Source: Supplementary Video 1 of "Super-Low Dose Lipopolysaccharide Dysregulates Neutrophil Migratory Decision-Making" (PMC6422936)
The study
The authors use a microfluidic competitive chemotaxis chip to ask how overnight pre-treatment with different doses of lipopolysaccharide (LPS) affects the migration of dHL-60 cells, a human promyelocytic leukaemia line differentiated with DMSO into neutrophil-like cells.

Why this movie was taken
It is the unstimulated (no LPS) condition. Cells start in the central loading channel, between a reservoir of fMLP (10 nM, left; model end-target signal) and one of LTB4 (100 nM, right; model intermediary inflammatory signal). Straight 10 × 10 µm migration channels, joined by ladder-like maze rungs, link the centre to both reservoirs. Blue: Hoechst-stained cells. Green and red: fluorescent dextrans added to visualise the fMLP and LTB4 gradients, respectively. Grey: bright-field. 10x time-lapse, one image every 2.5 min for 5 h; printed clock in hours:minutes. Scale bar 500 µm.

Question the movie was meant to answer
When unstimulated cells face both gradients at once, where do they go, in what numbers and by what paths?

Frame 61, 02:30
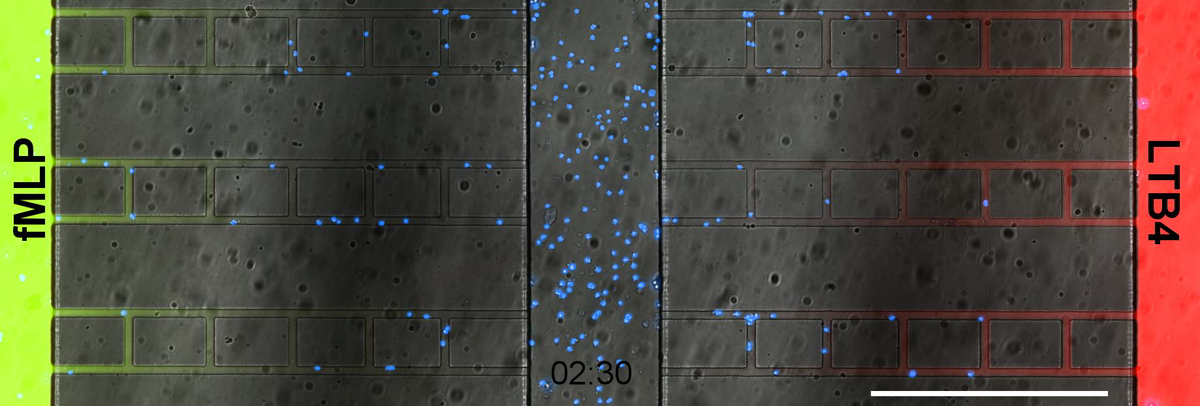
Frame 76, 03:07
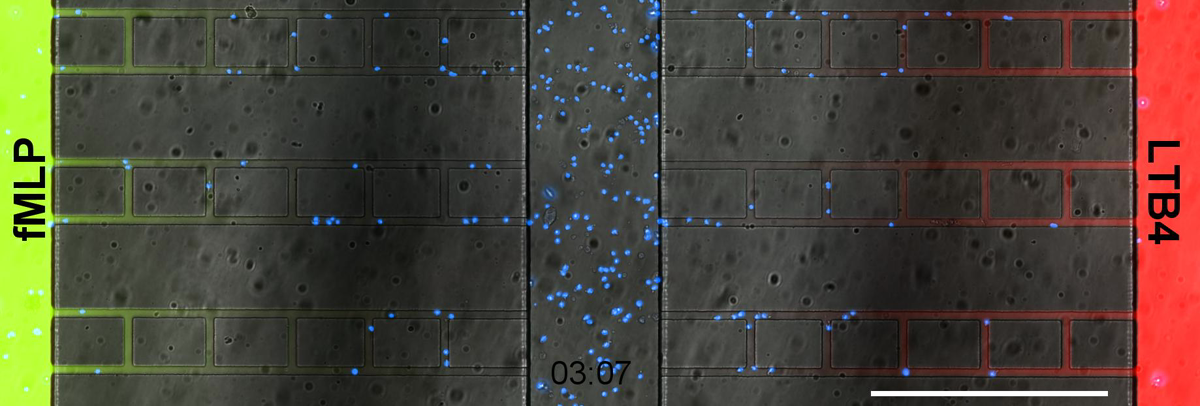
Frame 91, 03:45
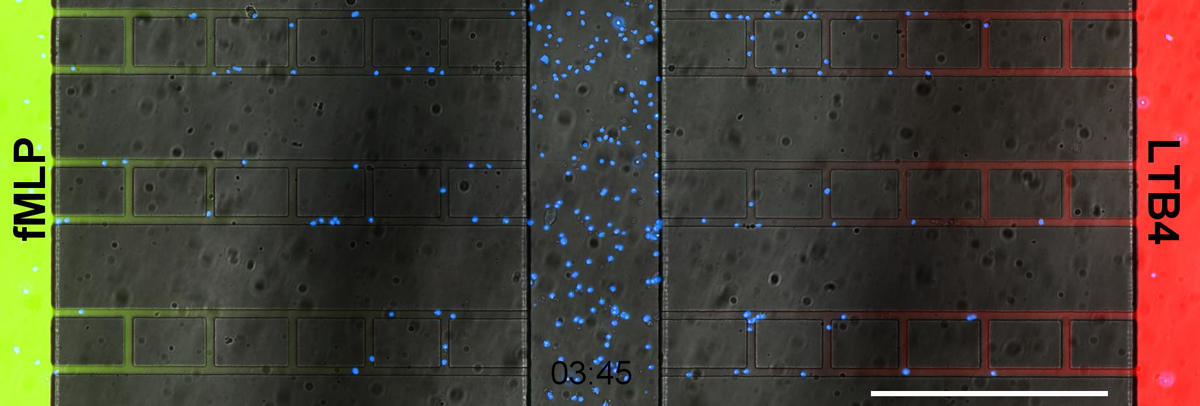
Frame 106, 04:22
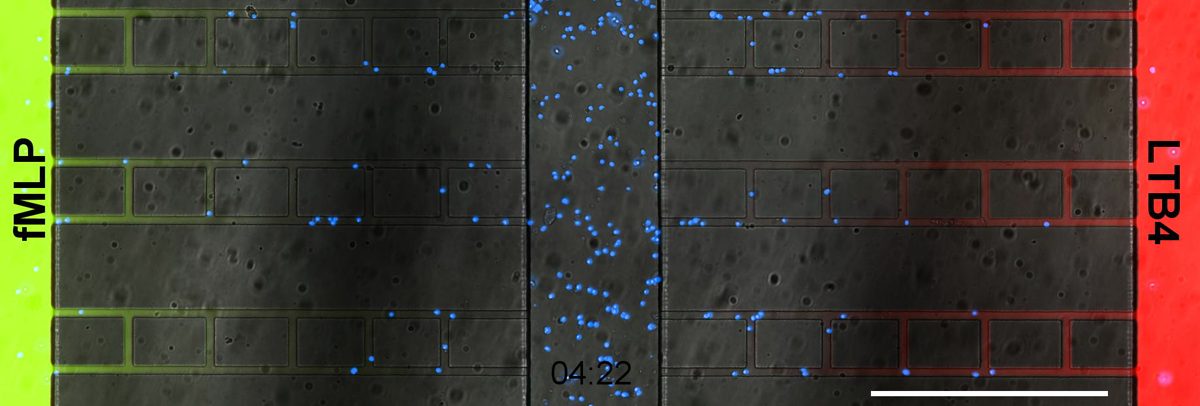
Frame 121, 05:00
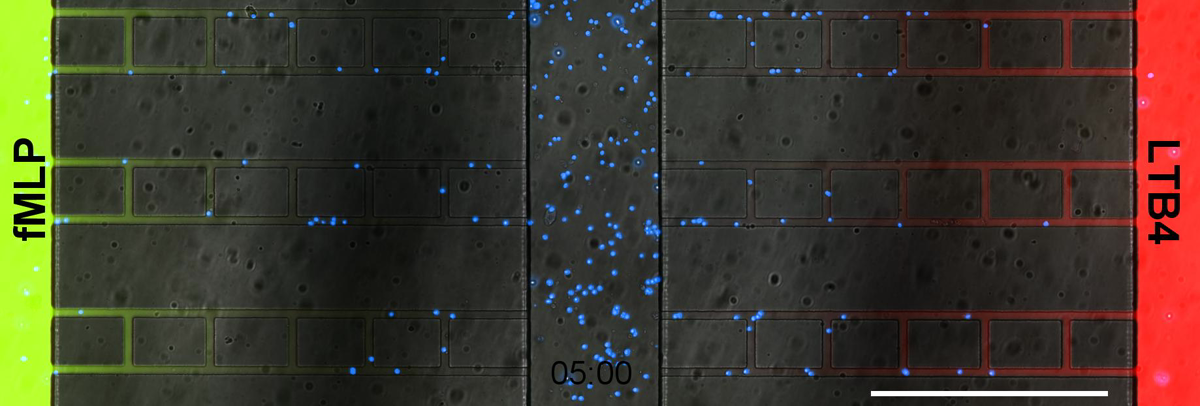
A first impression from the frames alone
Central nuclei still rearrange while maze cells are almost frozen. Seen: in the last 75 minutes maze nuclei keep nearly the same positions from one sample to the next. In the centre, wall-bound groups are fixed, but many free nuclei change arrangement over 7-10 minutes. Spacing on the sheets is too coarse to track individuals. Inference: if the central cells are crawling, the slowdown is specific to confinement (lasting squeeze, adhesion to channel walls, local desensitisation), and general phototoxicity or exhaustion becomes less likely. If flow carries them, the contrast says nothing about motility. The notes give the slowdown a shared cause without making this comparison.

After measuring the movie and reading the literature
Late movement in the central channel is mostly drift
In the last 75 minutes the cells in the middle channel keep changing places while those in the narrow channels are nearly still, but 46 of 47 moving central cells are drifting the same way as dye-free specks, and apart from that drift the central cells have slowed down strongly too.

Two needed tests first. No unilluminated or unstained control exists, so the cause of the slowdown cannot be tested. And a test of whether centre and maze slow equally did not come out cleanly in favour of equality.

The first reader saw that, after 03:45, nuclei in the loading channel still change arrangement while those in the mazes hardly move. That is so. In 30 minutes interior central cells move a median 31.7 um and 60% of 78 go further than 15 um; in the maze it is 4.4 um and 21% of 81. Stage drift is under 0.7 px.

Most of the central movement is not crawling. Of 47 mobile central cells, 46 travel up the image on nearly straight, parallel paths at about 2 um/min. Specks without nuclear dye go the same way: 16 of 16 late, 24 of 24 in mid-movie, against one up and one down in a control strip beside the channel. Videos 2 and 3 drift the other way, and Video 7 only weakly. Flow along the channel is the natural reading; its driver, perhaps unequal pressure at the ports, was not measured.

Sideways movement, at right angles to the drift, shows what the cells do themselves. In the centre, 10-minute steps over 5 um fall from 0.64 to 0.24 between the first and last 50 minutes; maze cells along their channels go from 0.86 to 0.24. But one axis in open space understates a two-dimensional crawl. Scaled to two dimensions, the late central share is 0.46 against 0.25 in the maze, while mean displacements overlap, 5.6 and 4.8 um. Some of the central sideways motion is probably passive, since specks also shift sideways by 0.3-0.4 um/min.

By the same estimate, mean displacement fell by 68, 58, 58 and 37% in the centre and 75, 61, 57 and 55% in the maze in Videos 1, 2, 3 and 7. So slowing is seen in both places in 4 of 4 movies, one of them without chemoattractant. A slowdown confined to the maze is not supported; a modest extra loss there, clearest in Video 7, is possible. Early maze values rest on few tracks (15 in Video 1).

The paper reports neither drift nor this comparison in the text, Figures 1-6 or supplements. The reader's own refutation, collective and parallel displacement, is met for the visible rearrangement.

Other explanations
1. Slowdown specific to confinement, with central cells still crawling. For: raw central speed is twice maze speed; two-dimensional estimate of late mobile fraction higher in the centre in Video 1 (0.46/0.25), Video 3 (0.70/0.47) and Video 7 (0.77/0.51), not in Video 2 (0.49/0.45); mean displacement clearly higher only in Video 7 (12.4, CI 11.5-13.3, against 8.7, 7.4-10.0). Against: central means fell 68, 58, 58 and 37% in Videos 1, 2, 3, 7, maze means 75, 61, 57, 55%. As sole cause about 3%; as a modest addition about 15-20%.
2. Collective crawling along the channel. Against: specks move the same way and at least as fast. 1-2%.
3. Chip-wide loss of motility from Hoechst and light, exhaustion, medium or temperature. Explains the shared slowdown, including Video 7 without chemoattractant. The needed test, an unilluminated or unstained control, cannot be run. Inflow-end cells are not more mobile in Video 1 (0.17 at the bottom, 0.32 at the top), which does not favour light dose, but exposure outside the cropped frame is unknown.
4. Tracking, focus or stage artefact. Against: stage drift <0.7 px, late linking failure 2-6%, control strip without net motion.

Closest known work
Nearest opened: PMC7804120 (passages read): DMSO-differentiated HL-60 cells in tapered channels, 'arrest' defined as cells trapped in channels. Same: confined dHL-60 arrest. Differs: narrowing channels; no open-chamber comparison or time course in the passages read.
PMC6422936 (source, opened): plateau of arrivals plotted, drift and centre-maze comparison absent.
PMC6722731 (passages read): gravity-driven chemotaxis device; equal hydrostatic pressure is kept to avoid flow along the transversal channel. Same: pressure imbalance drives flow without pumps. Differs: designed flow; no cell drift in the passages read.
PMC11468280 (passages read): 57 nM Hoechst inhibits proliferation; motility not the read-out there.
PMC8379007 and PMC8718804 (passages read): related dHL-60 chip; motility as read-out of light damage in PC3 cells. PMC3897492, PMC5789854, PMC9054779: openings only.
Left as new: only a quality note on this dataset, that loading-channel displacement is largely drift.

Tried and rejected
- Subtracting a column-wise mean drift: left large residuals (late median 10.6 um per 10 min in mobile cells), since cells stick and roll at different speeds; motion at right angles used instead. These residuals cannot be split into crawling and uneven rolling.
- Nuclear elongation as a sign of polarity: unchanged (1.26 early, 1.25 late), so it does not show loss of polarity.
- Debris cross-correlation: upward secondary peak that did not scale cleanly with lag; specks tracked one by one instead.
- Inflow-end test of light dose: inconclusive.
- My first claim that centre and maze slow equally: narrowed after a check.

